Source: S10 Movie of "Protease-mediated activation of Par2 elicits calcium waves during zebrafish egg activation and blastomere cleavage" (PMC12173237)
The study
The authors use zebrafish mutants, inhibitors and injections to ask whether serine proteases and the protease-activated receptor Par2a have a role in calcium signalling during egg activation and early cleavage.

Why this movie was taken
It compares two injections in naturally fertilized eggs from par2a mutant mothers, of the class the authors call severe. Left: injected with KCl solution alone (control). Right: injected with IP3 in KCl (20 pmol, into the yolk). IP3 is a messenger that can release calcium from internal stores. Eggs carry the maternally deposited calcium sensor GCaMP6s (brighter when calcium rises). Fluorescence is shown in false colour; the scale bar at top right runs from 200 (black, then blue) through green, yellow and red to 2750 (white). Eggs were imaged unmounted on a zoom microscope; orientation is not stated. The printed clock runs from 240 to 735 s, about 5 s per frame; the caption counts from fertilization, though a related figure counts from injection. Scale bar 200 µm.

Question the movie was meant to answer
Do the level, location and duration of the calcium signal differ between eggs injected with IP3 and with KCl alone?

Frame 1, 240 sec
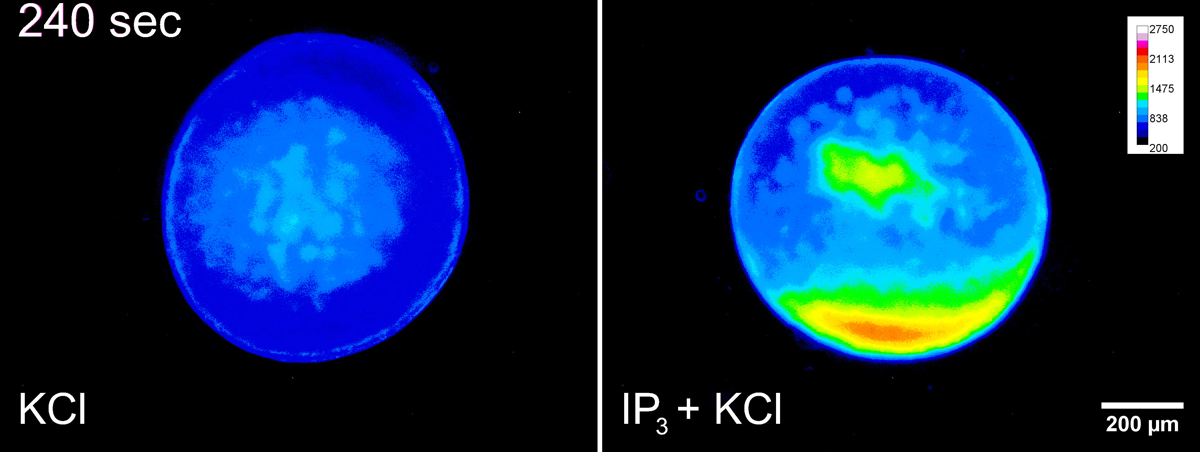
Each egg is a single cell whose cytoplasm is interspersed with yolk and also forms a thin cortical layer. In wild-type zebrafish, contact with water at spawning is enough to trigger calcium release through IP3 receptors on the endoplasmic reticulum, even without sperm (PMC12176225). The rise sweeps the egg, driving cortical granule exocytosis and helping cytoplasm stream to the animal pole to build the blastodisc. Par2a is a G-protein-coupled receptor of a family that can activate phospholipase C, which makes IP3. Injecting IP3 into eggs lacking maternal Par2a therefore asks whether the calcium stores can still respond when the messenger is supplied directly.

At 240 s the two eggs already differ. The KCl egg has low GCaMP6s signal, higher only in a patchy central area. This is probably the tail of a weak response, since uninjected severe eggs in this study still make a brief release when activated. The IP3 egg is higher over much of its area, with a strong cap along one edge (about twice the control's brightest centre) and a separate, weaker interior patch. So IP3 has probably released calcium from stores that remain usable without maternal Par2a. The cap may be the forming blastodisc and the patch yolk-associated cytoplasm or the injection site, but orientation is unknown. Thicker cytoplasm also holds more sensor, so the pattern alone does not map calcium concentration, and the onset preceded this frame.

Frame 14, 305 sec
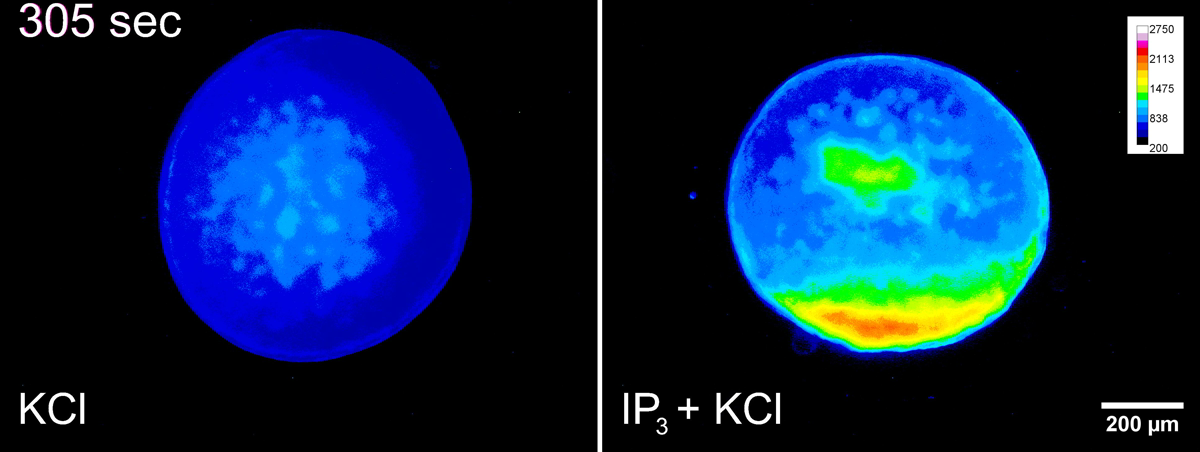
The two eggs are diverging in duration as well as level: the KCl egg's already weak calcium signal is subsiding, while the IP3 egg edges up to its highest egg-wide signal at about 260-270 s and then starts a very slow decline. In the KCl egg, GCaMP6s fades from the cortical rim by about 270-295 s, then one flank darkens and the central signal shrinks into islands. Pumps returning calcium to the endoplasmic reticulum or out of the egg could produce this gradual fall, though cytoplasmic movement or a slight tilt could contribute to its one-sidedness.

In the IP3 egg the cap keeps its level and its strongest zone even spreads by about a fifth, while the interior patch weakens modestly. GCaMP6s releases calcium within seconds, so slow sensor decay cannot explain a cap lasting over a minute. Release there probably still balances removal, although sensor-rich cytoplasm crowding into the cap could also enlarge its bright zone. The IP3 egg shortens by roughly 20 µm along the axis through the cap, perhaps through cortical contraction: a normally activated egg in this study also contracts early. Rotation or settling remains possible. No new wave appears in either egg.

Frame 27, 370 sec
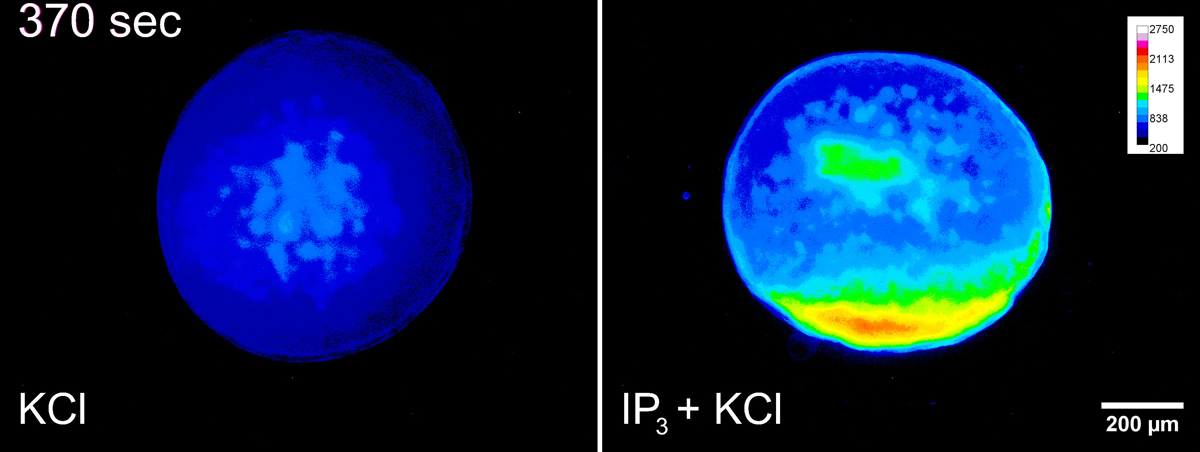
The KCl egg keeps drifting toward baseline, while the IP3 egg still sustains a much higher calcium signal. In the KCl egg, GCaMP6s on the already dim flank falls almost to the bottom of the scale, and the central signal retreats gradually. Its main islands stay nearly in place as their margins shrink, which points to falling calcium within a largely fixed cytoplasm-yolk arrangement and makes cytoplasmic flow a less likely cause of the fade. Removal probably outpaces release, although bleaching could add to such a small drop.

In the IP3 egg the cap declines only slightly, while the interior patch shrinks and loses its brightest core. This unequal fading argues against bleaching alone. Perhaps IP3 receptors or stores last longer near the cap, or the patch marks local IP3 that is dispersing or being broken down. The elevation stays regional, with no new wave and no clear growth of the cap that would indicate cytoplasm streaming into it.

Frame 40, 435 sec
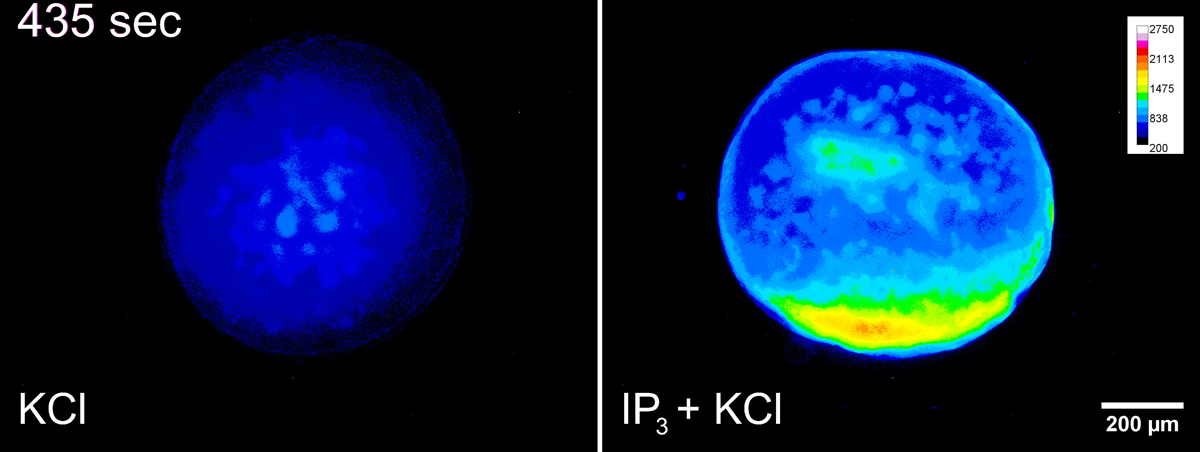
The KCl egg's calcium signal keeps subsiding, while the IP3 egg is slowly losing its elevation but remains far above the control, more than a minute further on. In the KCl egg, the dim margin spreads from one flank around most of the circumference, and the central GCaMP6s signal breaks into a few islands that barely move. The steady decline, with no rebound or spike, fits continued calcium removal with little new release. The surviving islands are probably thicker pockets of cytoplasm among yolk, so they need not hold more calcium.

In the IP3 egg, the cap now loses most of its brightest zone, whose area shrinks by about four fifths, although the cap's level falls only a few percent. The interior patch drops by nearly a tenth, so the cap still outlasts it. A shallow shoulder sharpens at one end of the cap and the egg's outline widens slightly. Early blastodisc bulging or cortical contraction could produce this, but so could a small rotation, and the cap still shows no clear growth.

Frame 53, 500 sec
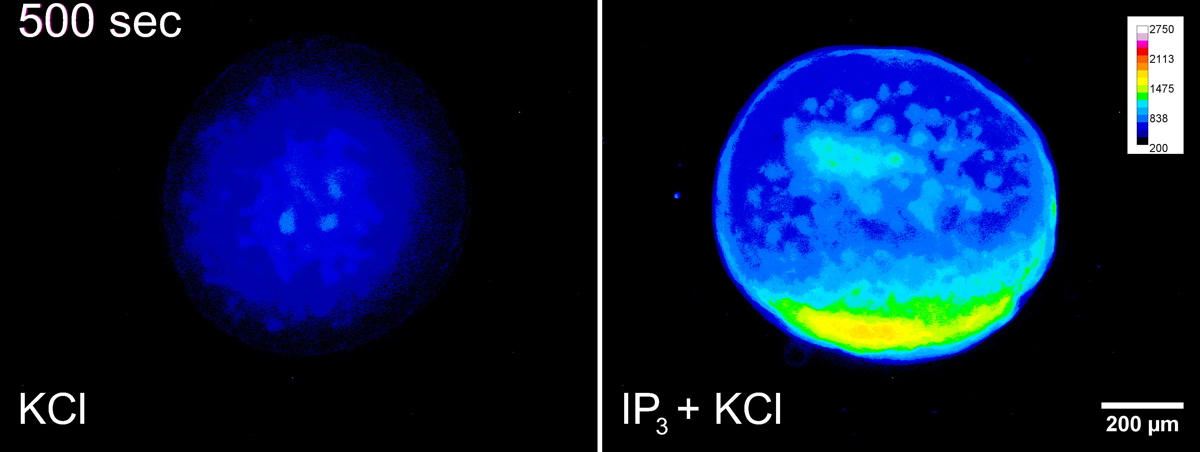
Calcium removal keeps outpacing release in both eggs, but the IP3 egg is declining from a much higher level and its cap still reads well above anything in the control. In the KCl egg, GCaMP6s fades without a rebound: the small central islands drop into the background and three remain, two of them clearly strongest, in the same places. That fits fixed pockets of sensor-rich cytoplasm following an egg-wide fall, though bleaching may contribute.

In the IP3 egg, the cap loses its brightest core by about 470-480 s and the interior patch falls slightly further. The slow, graded loss suggests waning IP3 action, perhaps through IP3 breakdown or store depletion, rather than abrupt shutoff. The cap shows no clear growth.

The IP3 egg's outline also grows by about 2% along both axes, while the control's hardly changes. The yolk-associated pockets inside it move apart sideways by a similar amount, so the egg itself is spreading and this is not only a chorion lifting away around it. Cortical contraction alone would not enlarge the egg in both directions; slight swelling or settling is more likely.

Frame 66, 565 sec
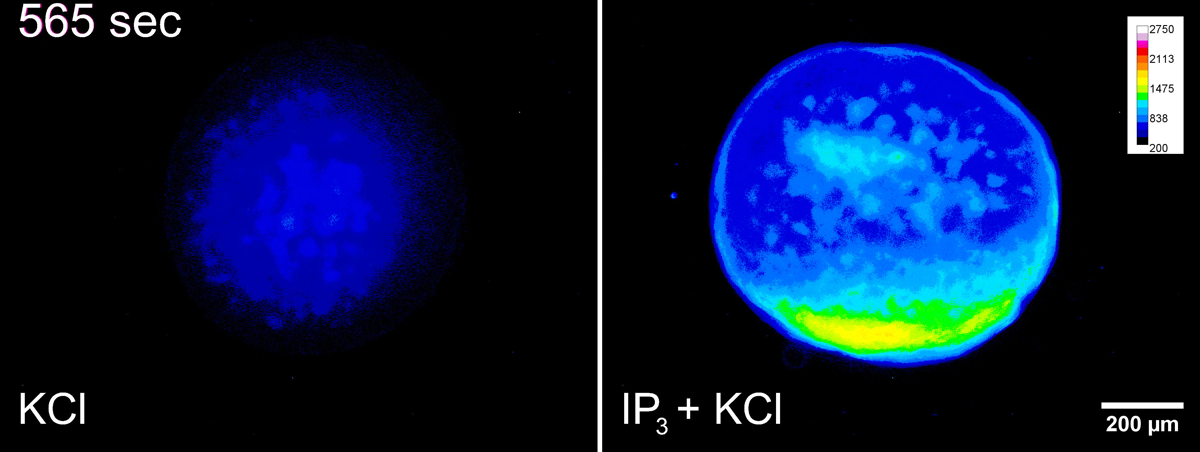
The KCl egg settles further toward resting calcium, while the IP3 egg keeps declining and its cap now fades faster than in the previous minutes, though it still reads far above the control. In the KCl egg, the last central pockets shrink to faint specks without moving, and GCaMP6s at the margin sinks further. No second release appears.

In the IP3 egg, the cap loses what remained of its strongest core and its level drops by nearly 6% in about a minute, while the interior patch dims by a similar fraction. Removal is therefore gaining on release in the cap too, perhaps as IP3 is broken down or the stores run low. The remaining elevation could also partly reflect sensor-rich cytoplasm at a lower calcium level. The control's uniformly low signal argues against sensor alone, but its thick cytoplasm may be facing another way, and sensor load can vary between eggs.

The cap fades unevenly, with its strongest zone now interrupted toward the shouldered end. Local calcium loss or a change in cytoplasm thickness could do this. The egg's outline again widens slightly, but the cap does not clearly thicken, so blastodisc growth remains unproven.

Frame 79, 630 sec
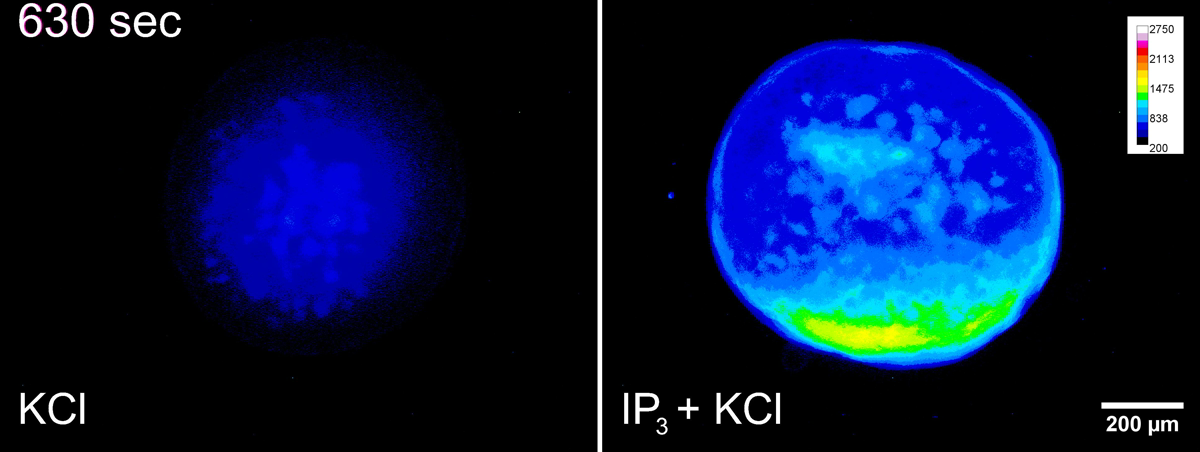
The KCl egg's decline pauses, while the IP3 egg is still coming down from its elevation. In the KCl egg, GCaMP6s in the centre stops falling at about 570 s, recovers by about 2% until roughly 605 s and then slips back, with the two central specks brightening and dimming in place. A tiny calcium rise could do this, but nothing spreads and a small change in illumination would look the same, so it is weak evidence for new release. The low level probably combines resting-calcium sensor signal with yolk autofluorescence. With this wobble in the control, the pause cannot tell how much bleaching contributes to the IP3 egg's fade.

In the IP3 egg, the cap's strongest zone contracts to one main core, after the separate remnant toward the shouldered end fades early in the interval, and the cap's level drops by about another 6%. The interior patch and cortical rim away from the cap dim slightly too. Removal therefore still exceeds release, perhaps as IP3 is broken down while stores still leak. The outline again expands slightly and skews, but the cap does not thicken, so swelling, settling or a slight rotation remains as plausible as cytoplasmic reorganization.

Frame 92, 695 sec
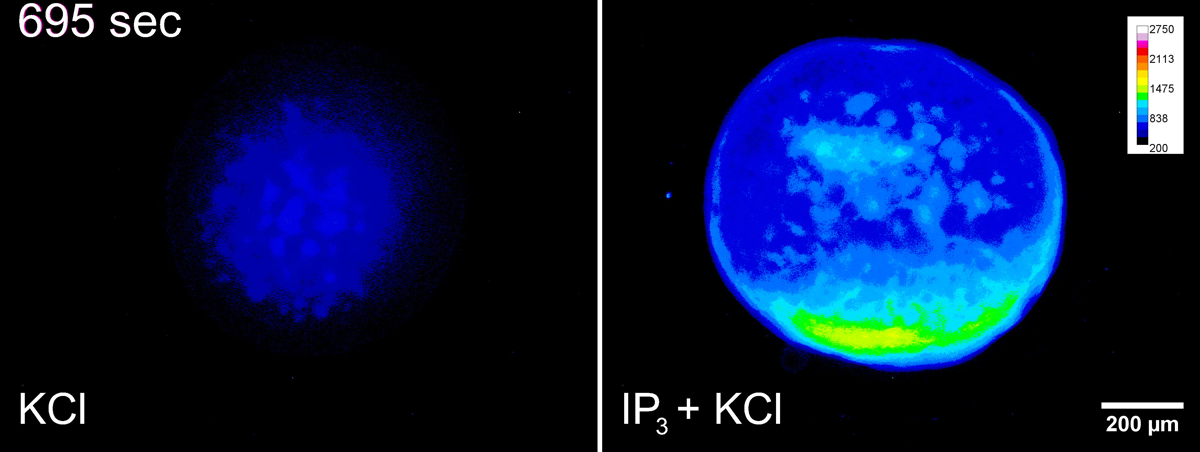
Neither egg shows a new calcium release, and both continue to fade slowly, so the IP3 egg keeps a clear elevation more than seven minutes into the recording. In the KCl egg, the decline resumes: the last two central specks flicker and then vanish almost completely into the surrounding GCaMP6s signal, while the lit central area shrinks slightly at its margins. The yolk-associated pockets stay in place, so this is fading rather than cytoplasmic flow. The control has therefore not yet reached a stable floor, and slow bleaching could account for part of the drop in either egg.

In the IP3 egg, the cap's main core dims by about 5% and the band toward its shouldered end thins and breaks up. The interior patch dims too but keeps a few small brighter spots and still stands clearly above the yolk around it. Pumping probably still slightly exceeds residual release or store leak. The cap keeps its place without thickening, so sustained calcium here comes with no clear sign of blastodisc growth, at least in this view.

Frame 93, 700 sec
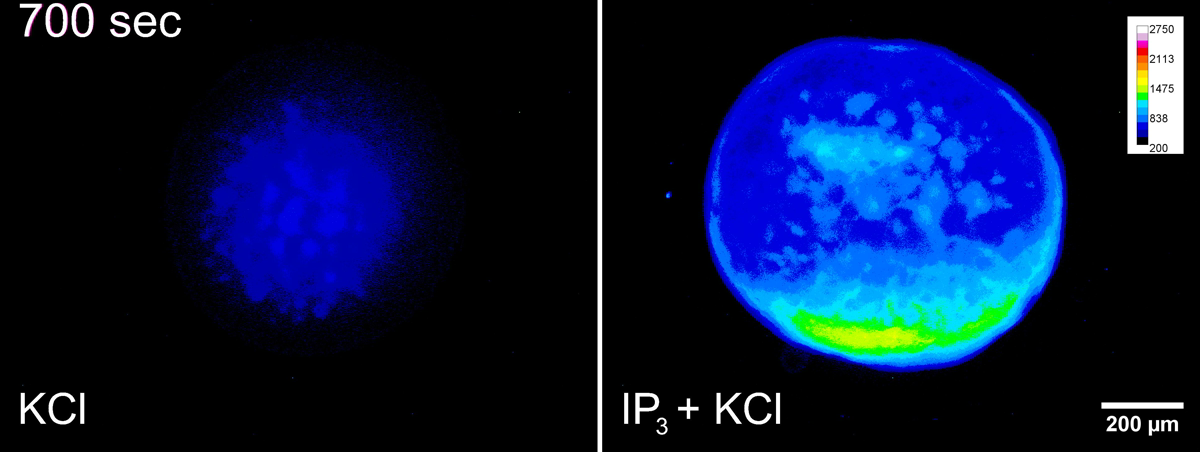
Neither egg visibly changes its calcium state over these 5 s. The KCl egg stays near the bottom of its range, and its GCaMP6s-lit pockets among the yolk keep their positions and brightness, with only noise-level flicker at the margin. The IP3 egg holds its cap, the weaker interior patch and its outline, and any dimming of the cap's core is too small to count as a step.

Calcium waves in other activating fish eggs travel at roughly 10 µm per second, so a new wave would have advanced about 50 µm here, enough to see. None appears. The IP3 egg is therefore probably still in a slow imbalance, with pumping barely exceeding residual release or leak from its stores, rather than firing new pulses. An interval this short cannot separate that slow calcium loss from bleaching.

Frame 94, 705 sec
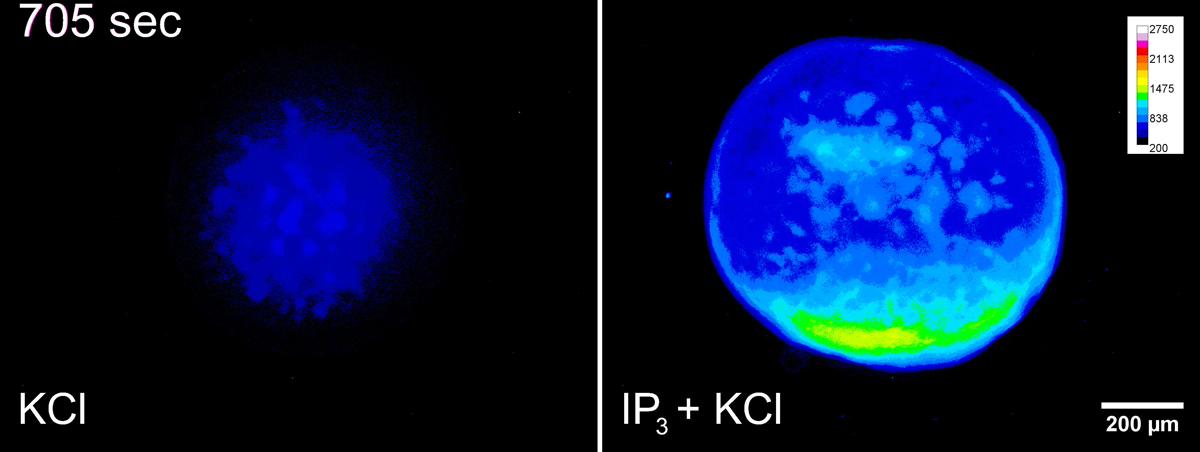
Neither egg makes a new calcium release in these 5 s, and both remain in the slow tail of their responses. In the KCl egg, the GCaMP6s signal drops in one small step: about a tenth of its lit area falls below the display range and the centre loses 1-2%, more than in the preceding 5-s intervals, while the pockets among the yolk keep their positions and shapes. The margin and the centre dim together within a single interval, without a front, whereas pumps have cleared calcium here gradually. A small change in illumination or camera offset is therefore a more likely cause than a burst of calcium removal.

The IP3 egg shows no matching step and keeps the same cap, weaker interior patch and thin cortical rim, with no spread between them. The cap's stability over seconds fits slow turnover, with residual release or store leak probably almost matching pumping. It does not show whether injected IP3 is still acting, because sensor-rich cytoplasm with modestly raised calcium could look the same.

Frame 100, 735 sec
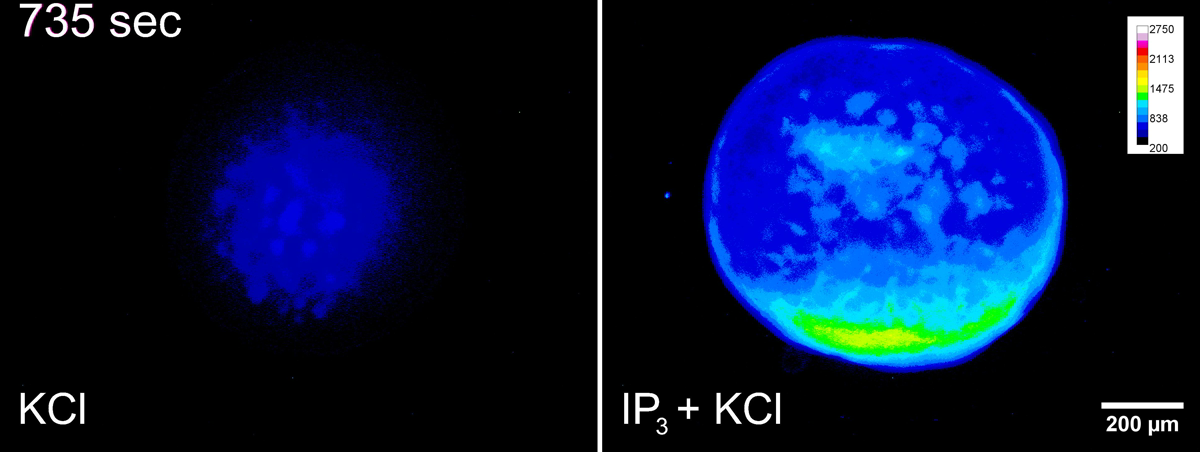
Neither egg makes a new calcium release in the last 30 s, so the recording ends with the difference between them intact. The KCl egg's pockets among the yolk hold their places while the faint GCaMP6s margin thins slightly, which fits a last trickle of calcium removal or slow bleaching. In the IP3 egg, the cap's main core and the interior patch lose only a sliver of area, without spreading or moving.

For this pair, IP3 goes with a higher signal, concentrated in the cap, that outlasts the control's by minutes. This supports calcium stores and IP3 receptors that still work without maternal Par2a, placing the defect probably upstream, at IP3 production. It does not show that Par2a itself makes that IP3. The persistent cap may reflect continuing leak or weak pumping as well as lingering IP3, and egg orientation and sensor load remain uncontrolled. With no clear cap thickening, rescue of blastodisc formation is not shown here.

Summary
In a normally activating zebrafish egg, IP3 opens receptors on the endoplasmic reticulum. Calcium is released, drives cortical granule exocytosis and helps cytoplasm gather at the animal pole; pumps then clear it. These two eggs lack maternal Par2a, and one receives IP3 directly.

By 240 s the IP3 egg already has a strong GCaMP6s cap and a weaker interior patch, so release began before the recording. The KCl egg shows only a low central signal, probably the tail of a weak response. The control then fades to a few small pockets by 435 s. A brief 2% recovery at about 570-605 s does not spread and could be a change in illumination; the slow fall then resumes. The IP3 egg's signal peaks at about 260-270 s. Its patch weakens first; its cap holds until about 370 s, then fades steadily, losing about a quarter of its reading by 735 s, when it still reads nearly three times the control's centre. Removal therefore exceeds release or leak, but not by much. Neither egg shows a new travelling wave, and the cap does not clearly thicken.

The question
Partly. In this pair, level and duration differ clearly. At 240 s the IP3 cap reads roughly twice the control's centre, and it persists at 735 s, so its full duration exceeds the movie. In a companion movie without injection, a wild-type egg stays raised for about ten minutes, whereas a severe mutant egg fades within about six; the IP3 egg resembles the first and the control the second, in timing if not in level, since display scales differ. Location also differs in appearance (cap plus patch versus diffuse centre; compare 240 and 435 s), but this is the weakest comparison, because a control cap could face the camera and thick cytoplasm holds more sensor. With one egg each, an unseen onset and no baseline, the movie supports usable calcium stores without maternal Par2a, but not how Par2a acts.

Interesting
1. The IP3 egg first shortens slightly along the cap axis, then widens from about 805 to 905 µm (roughly an eighth), with a smaller net gain along that axis. The control's outline hardly changes until it dims below the display range. Yolk-associated pockets inside the IP3 egg spread sideways by about a tenth, so chorion lifting alone cannot explain it. A fertilized wild-type egg in this study also contracts and then widens by about a tenth within seven minutes, so IP3 may restore part of the normal shape response. I am confident of the expansion but not its cause; swelling and settling both fit. Membrane and chorion labels in side view would separate them.

2. The interior patch fades earlier than the cap, but roughly in step with the yolk around it, so it remains distinct at 735 s (about 1.4 times its surroundings, against 1.5 at 240 s). The cap may have longer release or slower pumping, or the patch may simply be a thicker pocket following the egg-wide fall. Confidence in the explanation is low. Co-inject a ratiometric reference dye, and uncage IP3 at different sites.

3. The cap's inner edge becomes more jagged from about 500 s, with fine projections toward the yolk clear by 700 and 735 s. These could be cytoplasmic channels feeding a blastodisc, but no flow was resolved and uneven fading could look similar, so confidence is low. In a wild-type egg of this study the blastodisc becomes prominent only after about half an hour, so its absence here says little. Track injected beads in oriented eggs for longer, with and without actin inhibitors.

